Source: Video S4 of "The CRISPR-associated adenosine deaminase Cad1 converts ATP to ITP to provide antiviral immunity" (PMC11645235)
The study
The authors put a type III-A CRISPR system carrying Cad1, an effector with a CARF domain and an adenosine deaminase domain, on a plasmid (pCRISPR) in Staphylococcus aureus RN4220, and test what it does during phage infection.

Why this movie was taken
It is one of a set comparing pCRISPR variants in single cells. Here the cells probably carry spacer spc43, against a late-expressed phage transcript (gp43), with both Cad1 and the Cas10 nuclease intact. If it is Video S3 instead, they carry Cad1 with nuclease-dead Cas10, probably with spc14, against an early transcript. Phase contrast is grey; green is GFP made by phage ΦNM1γ6-GFP early in its lytic cycle, marking infected cells. Single field in a CellASIC microfluidic plate, 37°C. Planned flow: BHI medium 1 h, phage 15 min, then BHI; the printed label (BHI in the first and last frames) appears to name the medium. Imaged every 2 min for a stated 17 h; 481 frames would be about 16 h. No clock seen. Scale bar 5 µm.

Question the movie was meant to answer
What happens to infected and uninfected cells, in growth, fluorescence and integrity, after phage is added?

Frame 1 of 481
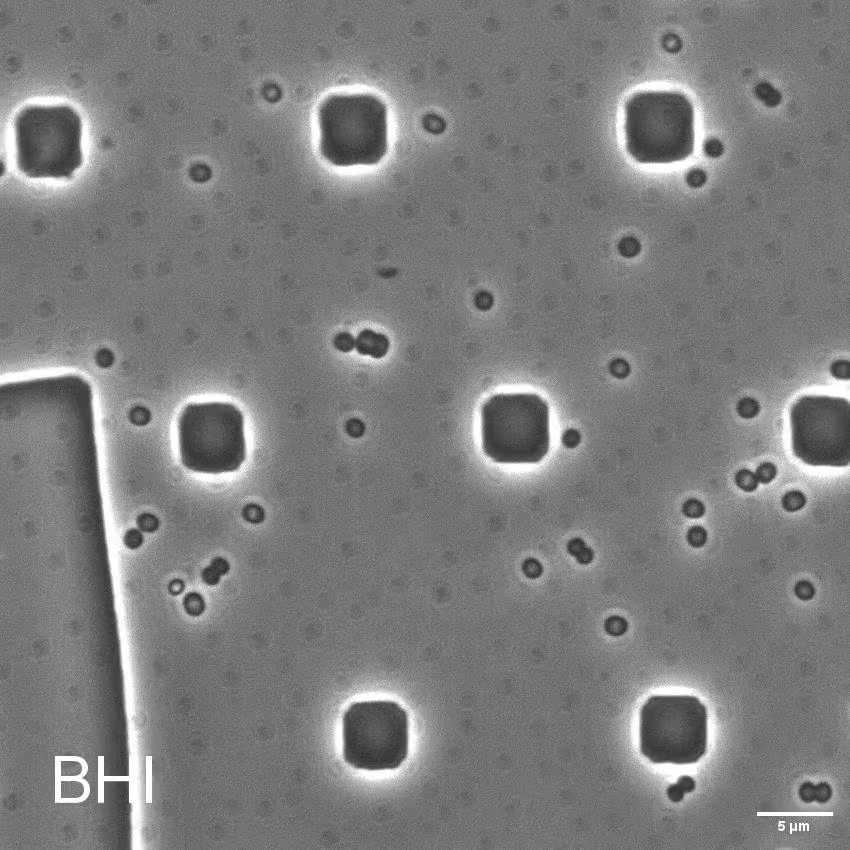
These *Staphylococcus aureus* cells are uninfected and sparsely seeded in warm BHI. Most are single cocci about 1 µm across, with a few pairs and small clusters of daughters still joined after division, as expected of a coccus that splits across its middle and separates late. Nearly all are phase-dark, so their envelopes hold dense cytoplasm. One small, pale-centred body beside a pair may be a damaged cell or one out of focus. No cell shows GFP, which fits phage not yet having arrived, since the reporter is made only from the ΦNM1γ6-GFP genome early in lytic growth. The large square posts are part of the chamber.

Each cell should carry pCRISPR. In type III-A systems, a guide RNA pairs with phage transcript, and Cas10 then cuts DNA and makes cyclic oligoadenylates from ATP. These bind Cad1's CARF domain and switch on its deaminase, which other work shows converts ATP to ITP. If the spacer targets late gp43, as is likely, a cell could make GFP before its defence is triggered. The experiment asks whether infected cells then lyse, stop growing while intact, or recover, and whether uninfected neighbours keep dividing. A single frame cannot show growth, so the coming divisions will set the baseline.

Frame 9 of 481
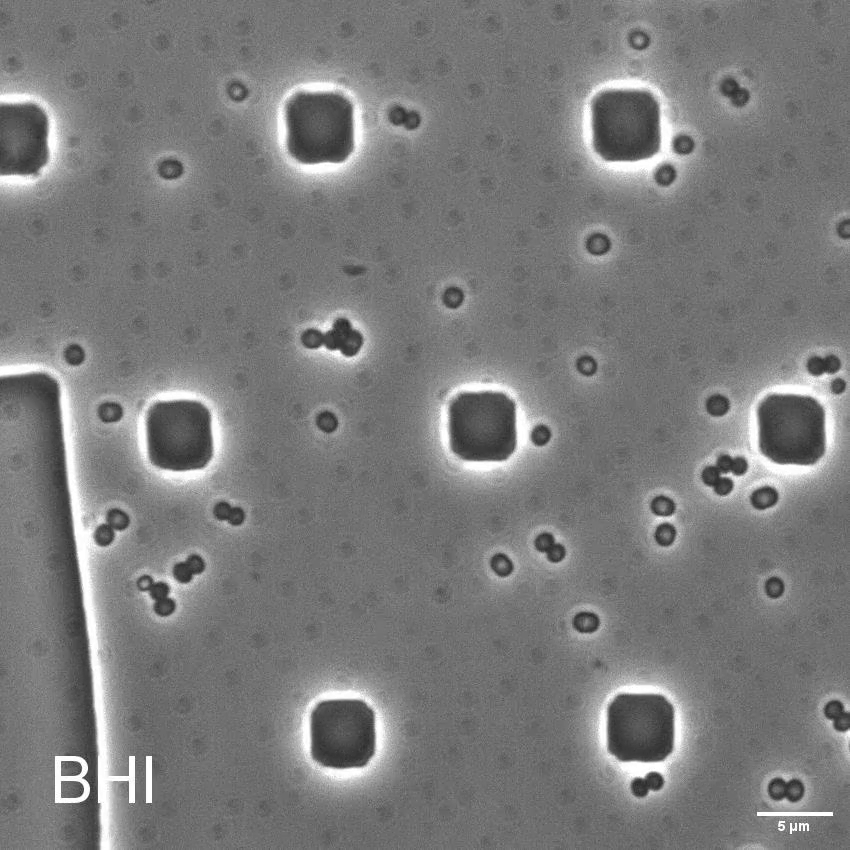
The uninfected cells are growing and dividing in BHI, setting the pre-phage baseline. Over about 16 minutes several cocci swell into ovals and resolve into joined pairs: the one beside the upper middle post, the one beside the pale body and one near the chamber wall. The pair by the right-hand post becomes four cells. The division beside the pale body goes from one oval to two distinct cells between successive 2-minute images. That suits *S. aureus*, in which other work shows slow septum building, then abrupt splitting of the outer wall as turgor pulls the daughters apart at a hinge. The oval "single" cells had probably begun their septa already.

Other cells have only enlarged, so the population is unsynchronised. Without phage transcript to trigger Cas10, Cad1 should be idle, and carrying the system clearly permits division. No GFP appears. The pale body neither grows nor divides beside its active neighbours, which favours a dead or damaged cell.

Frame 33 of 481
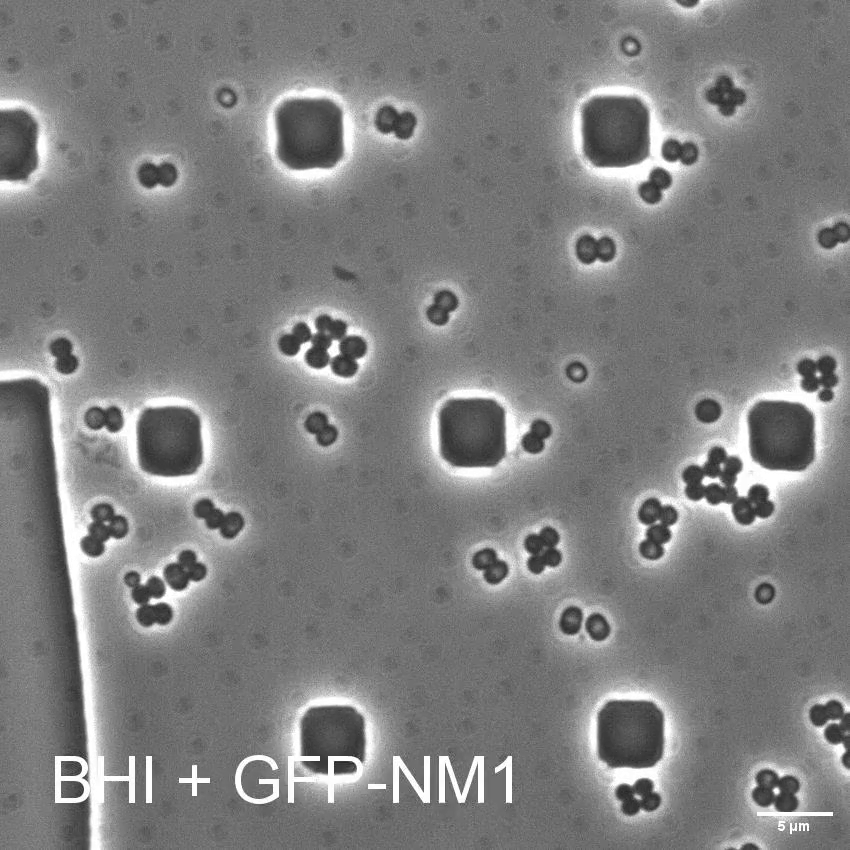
Before the phage arrives, most of the cells complete about one round of division in 48 minutes. Single cocci become pairs, many pairs become fours, and the central cluster roughly doubles. The pair beside the pale body shows how: each daughter stretches across the pair's long axis, then both split within about 8 minutes. This fits *S. aureus* placing successive septa at right angles, with daughters staying attached and building clusters.

A minority do not divide. Several isolated cocci stay single and ring-like with pale centres, and one by the right-hand post stays single but dark. They may be dormant or damaged, or slightly out of focus, but phage did not cause their arrest, which predates it. The pale body also stays undivided but now looks darker, so focus may explain some of its earlier paleness.

The medium is now labelled BHI plus phage. No cell shows GFP, as expected: phage must still adsorb, inject DNA and express the reporter, and GFP must mature. Cad1 should therefore still be idle.

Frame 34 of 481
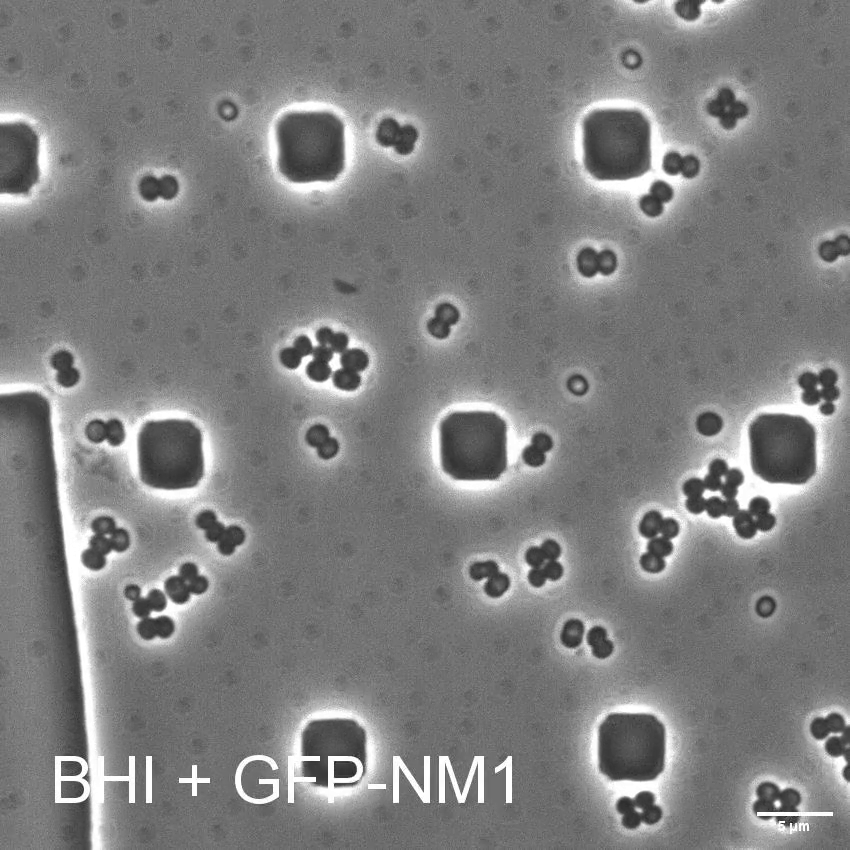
Cells keep dividing as phage arrives. Within this 2-minute step, four swollen cocci split into distinct daughters: one in the pair beside the upper middle post, the lower end cell of a short chain, and one cell in each of two pairs near the middle. Each goes from a single oval to a notched doublet with little total enlargement, which supports the earlier view that the septum was already built and only the outer wall gave way. In the three pairs, the sister cell stays whole, so even cells born together are some minutes out of step.

Four splits among several dozen cells roughly matches the earlier pace of about one round in 48 minutes, so phage exposure need not explain them. Septa ready to split now were probably started before phage came.

No cell shows GFP or loses its phase-dark contents. Adsorption and DNA injection may have begun but are invisible here, and nothing yet suggests that Cad1 is active.

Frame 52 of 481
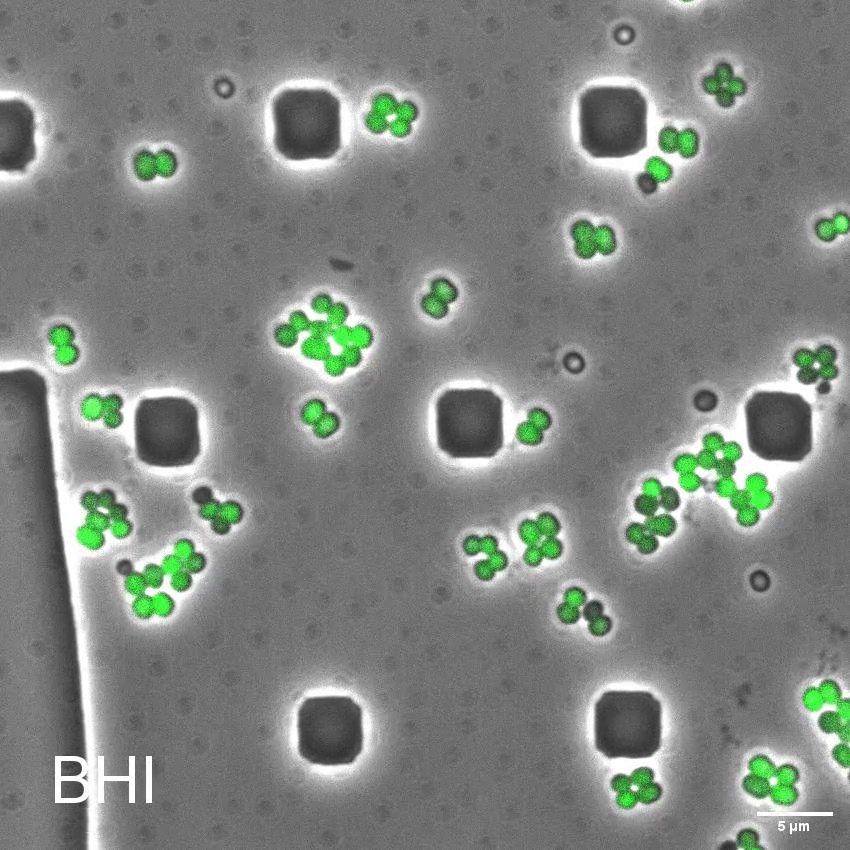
Phage has entered nearly every growing cell and is expressing its early genes. GFP first becomes detectable in the lower-left cluster near the chamber wall within about 8 to 10 minutes, some 15 minutes after the phage medium is first labelled. By 12 minutes it is also clear in the lower part of the cluster by the right-hand post and a pair near the upper right post. Within 6 more minutes most cells show it, then brighten unequally, probably reflecting differences in adsorption time or phage number. A few attached cells lag or stay dark.

The isolated ring-like cells and the pale body remain GFP-negative, supporting dormancy or damage: they may lack the metabolism for phage expression.

Some cells still divide, but many pairs remain pairs, so division may be slowing. In the last 2 minutes, a bright cell in the right-hand cluster is replaced by grey residue, probably lysed, and the lower cell of the upper right pair abruptly loses its GFP. Both come from groups that lit early, consistent with phage lysis outrunning a late-triggered defence. Most infected cells remain intact, but Cad1 activity cannot yet be inferred.

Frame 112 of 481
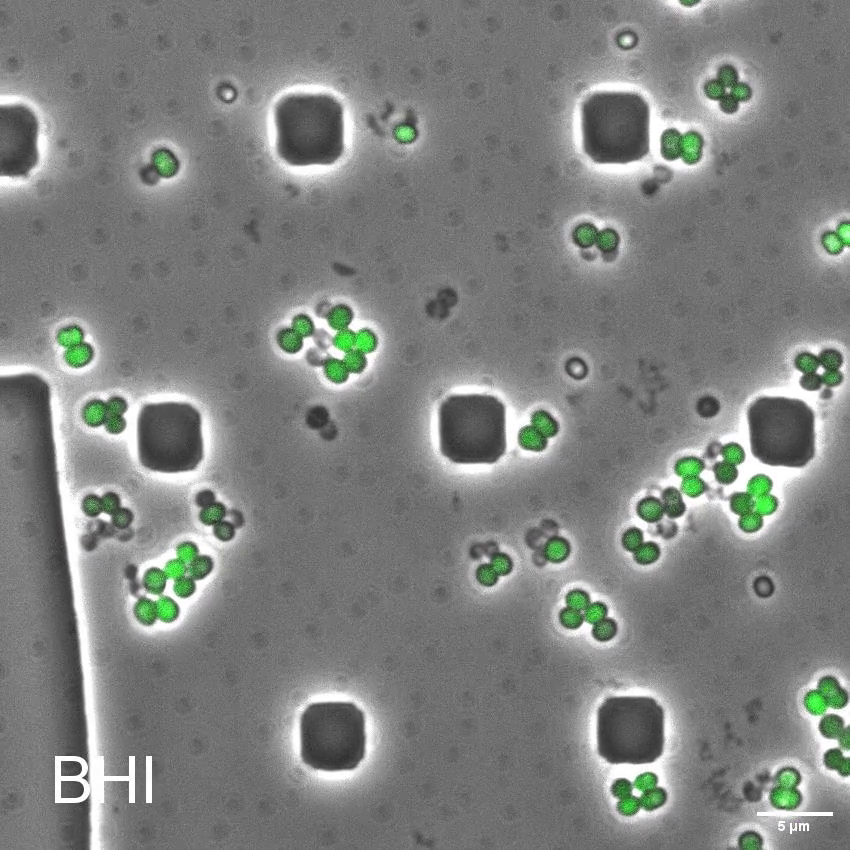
Infected cells separate into two fates: some lyse, while the rest stay intact but stop multiplying. Lysis is fastest in the first 40 minutes: the four-cell cluster beside the upper middle post is reduced to one GFP-positive cell, and others leave pale remnants, as expected when phage holin and endolysin breach membrane and wall. Losses then become sparse, though one cell below the central cluster still loses its GFP 80 to 100 minutes in, and the brightest cell of the group near the chamber wall empties abruptly about 110 minutes in.

The survivors remain phase-dark and keep GFP. Outlines of measured groups enlarge by about 9 to 24% in the first hour and then barely change. The pair by the central post and the cross-shaped group add no cells in two hours, against roughly one division per 48 minutes before phage. A lagging dark cell in the lower chain also lights up, then persists without dividing.

This slow halt fits Cad1 depleting ATP by making ITP, stalling both host and phage, but Cas10 cutting DNA or phage takeover could also contribute. Retained GFP alone does not show continuing phage expression. No GFP-negative cell visibly regrows.

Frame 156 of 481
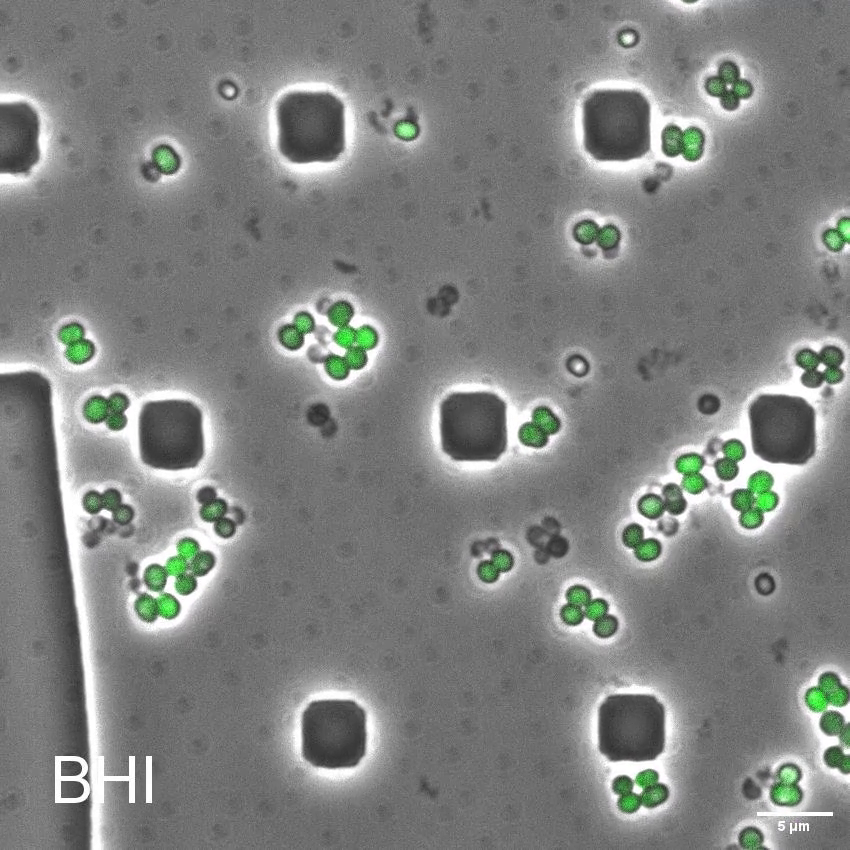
Nearly all surviving infected cells are now held in a stable arrest, neither lysing nor dividing over about 88 minutes. That is nearly two pre-phage division times, yet the cross-shaped four, the pair by the central post and the GFP-positive cells of the central cluster keep their numbers. Their dense contents and GFP show that their membranes are holding. Lasting GFP also fits the arrest: a stable protein is not diluted when cells do not grow, so it need not mean continued phage expression.

One cell, in the small group below the central post, fails within the first 14 minutes. It loses its GFP and bright phase halo but leaves a dark, cell-shaped body, suggesting that its contents leaked while much of its wall remained. Delayed phage lysis or death of an exhausted cell could explain this.

Most survivors have outlasted the main wave of lysis by hours, so the phage programme has probably stalled. ATP depletion by Cad1 would fit, but Cas10 cutting DNA or phage damage to the host could contribute. No recovery is visible, and the isolated ring-like cells remain GFP-negative.

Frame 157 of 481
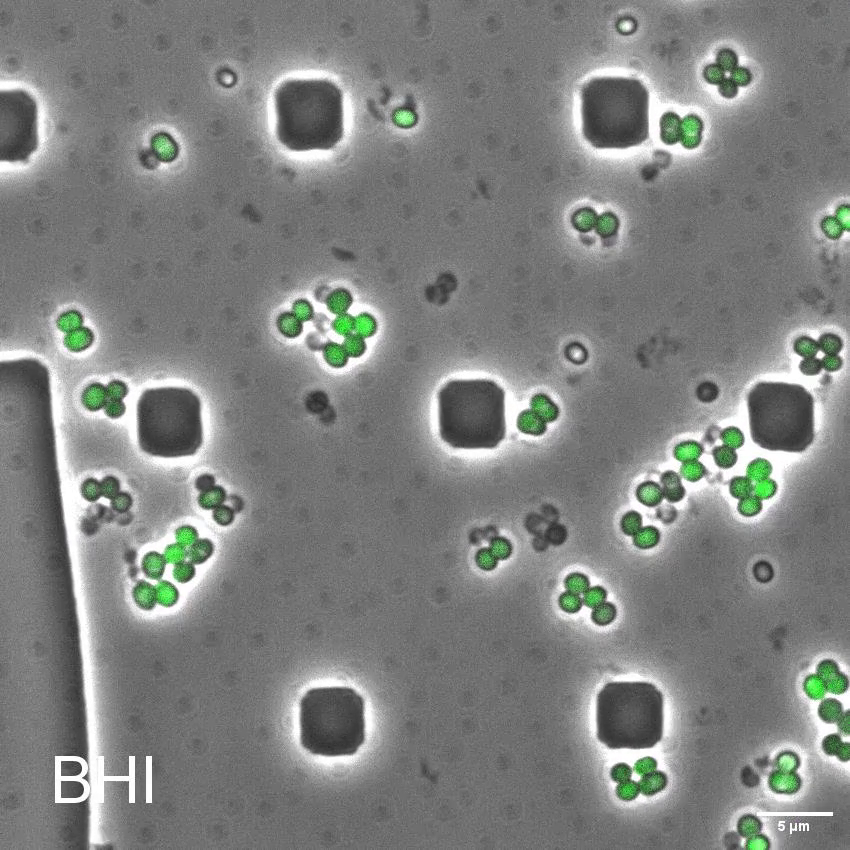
The infected survivors stay arrested and intact, with no division, lysis or recovery over these two minutes. Every GFP-positive cell in the cross-shaped four, the pair by the central post and the clusters near the right-hand post can be matched one to one. The GFP-positive cell that appears at the lower edge is not a new daughter: cells and posts shift together, bringing it into view.

About four hours after phage arrival, the cells still retain GFP and dense contents, so their envelopes remain sealed. The grey bodies left by failed cells also stay attached to their neighbours, probably because their walls are only partly digested. Two minutes is too short to test for slow regrowth, so this step neither strengthens nor weakens the idea that Cad1 holds the arrest by depleting ATP. The isolated ring-like cells remain GFP-negative and undivided.

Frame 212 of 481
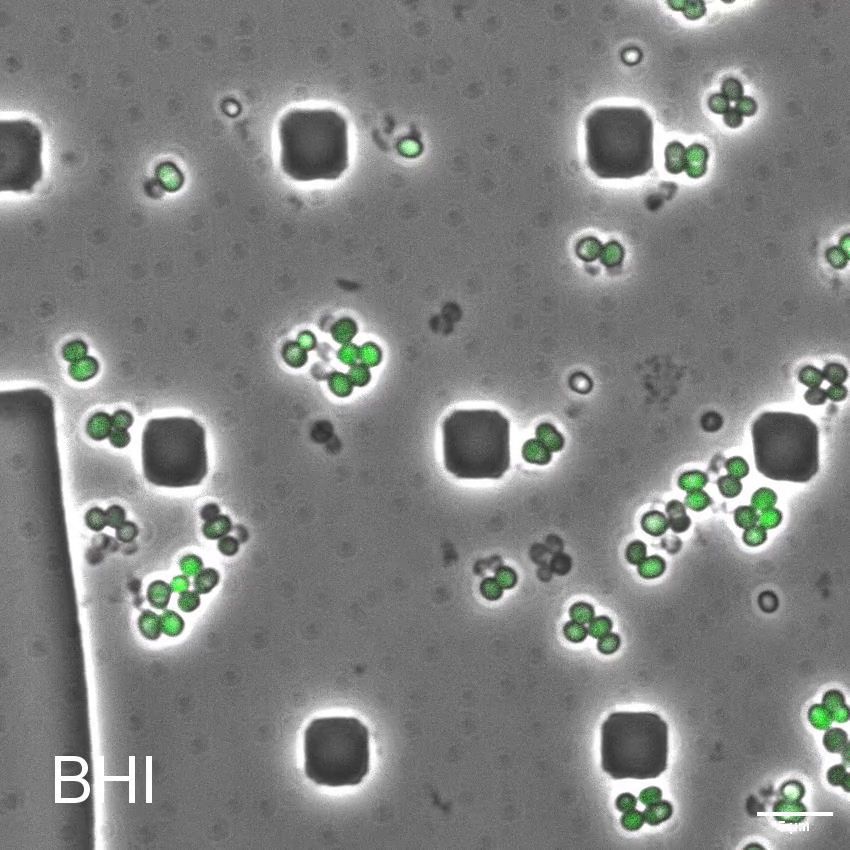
The infected survivors are still arrested about six hours after phage arrival, but a few suddenly lose volume without bursting. Over these 110 minutes, more than two pre-phage division times, the cross-shaped four, the pair by the central post and the group beneath the lower post add no cells and lose none.

The clearest case is the end cell of the four-cell group below the central post. Within one 2-minute step, 22 to 24 minutes in, its radius drops by about 15% and its centre turns bright while it keeps GFP. Over the next 80 to 90 minutes it slowly darkens again and regains about half of the lost radius. One cell in each of the two large GFP-positive clusters also becomes smaller and brighter, and these stay small. Such cells have probably lost turgor, with ions and water escaping so that the remaining proteins become concentrated; slow re-entry of water could explain the partial rebound. ATP depletion by Cad1 could weaken ion control, though phage holin damage could do the same. This qualifies the earlier view of sealed envelopes: retained GFP rules out large holes, not small leaks.

The rebound is not growth. No survivor resumes division, and the isolated ring-like cells stay GFP-negative and undivided.

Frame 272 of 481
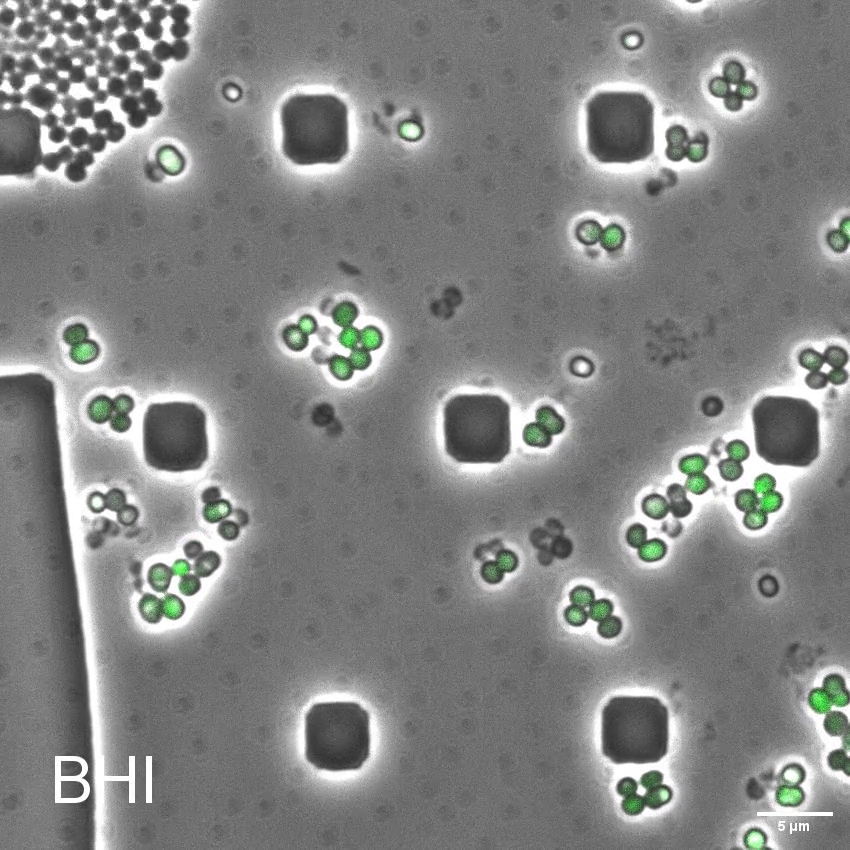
A GFP-negative population is now multiplying beside the arrested cells. A packed sheet of dark cocci enters from beyond the corner nearest the upper left post about 60 to 80 minutes in, and its edge advances roughly 8 to 9 µm over the last 40 minutes. Continued division probably pushes it outward. Its founders, out of view, probably escaped infection, though cells that cleared phage or became resistant could look the same. This growth shows that the medium still supports division, so nutrient shortage is unlikely to explain the infected cells' arrest.

The infected survivors do not regrow, but two beside the upper right post show that arrest caught some cells mid-division. The right doublet loses GFP from one half within a single 2-minute step, about 42 minutes in, leaving a dark remnant; its other half keeps GFP, so a finished septum had already sealed two compartments. Its dim oval neighbour then splits into two distinct cells in one step, about 86 minutes in, with little enlargement and over seven hours after phage arrival. Probably its septum was already built and only the outer wall gave way, so this is separation rather than recovery.

The cross-shaped four stays four. One cell in the lower-left cluster loses most GFP but leaves a dark body, suggesting leakage without complete wall breakdown, and others turn pale.

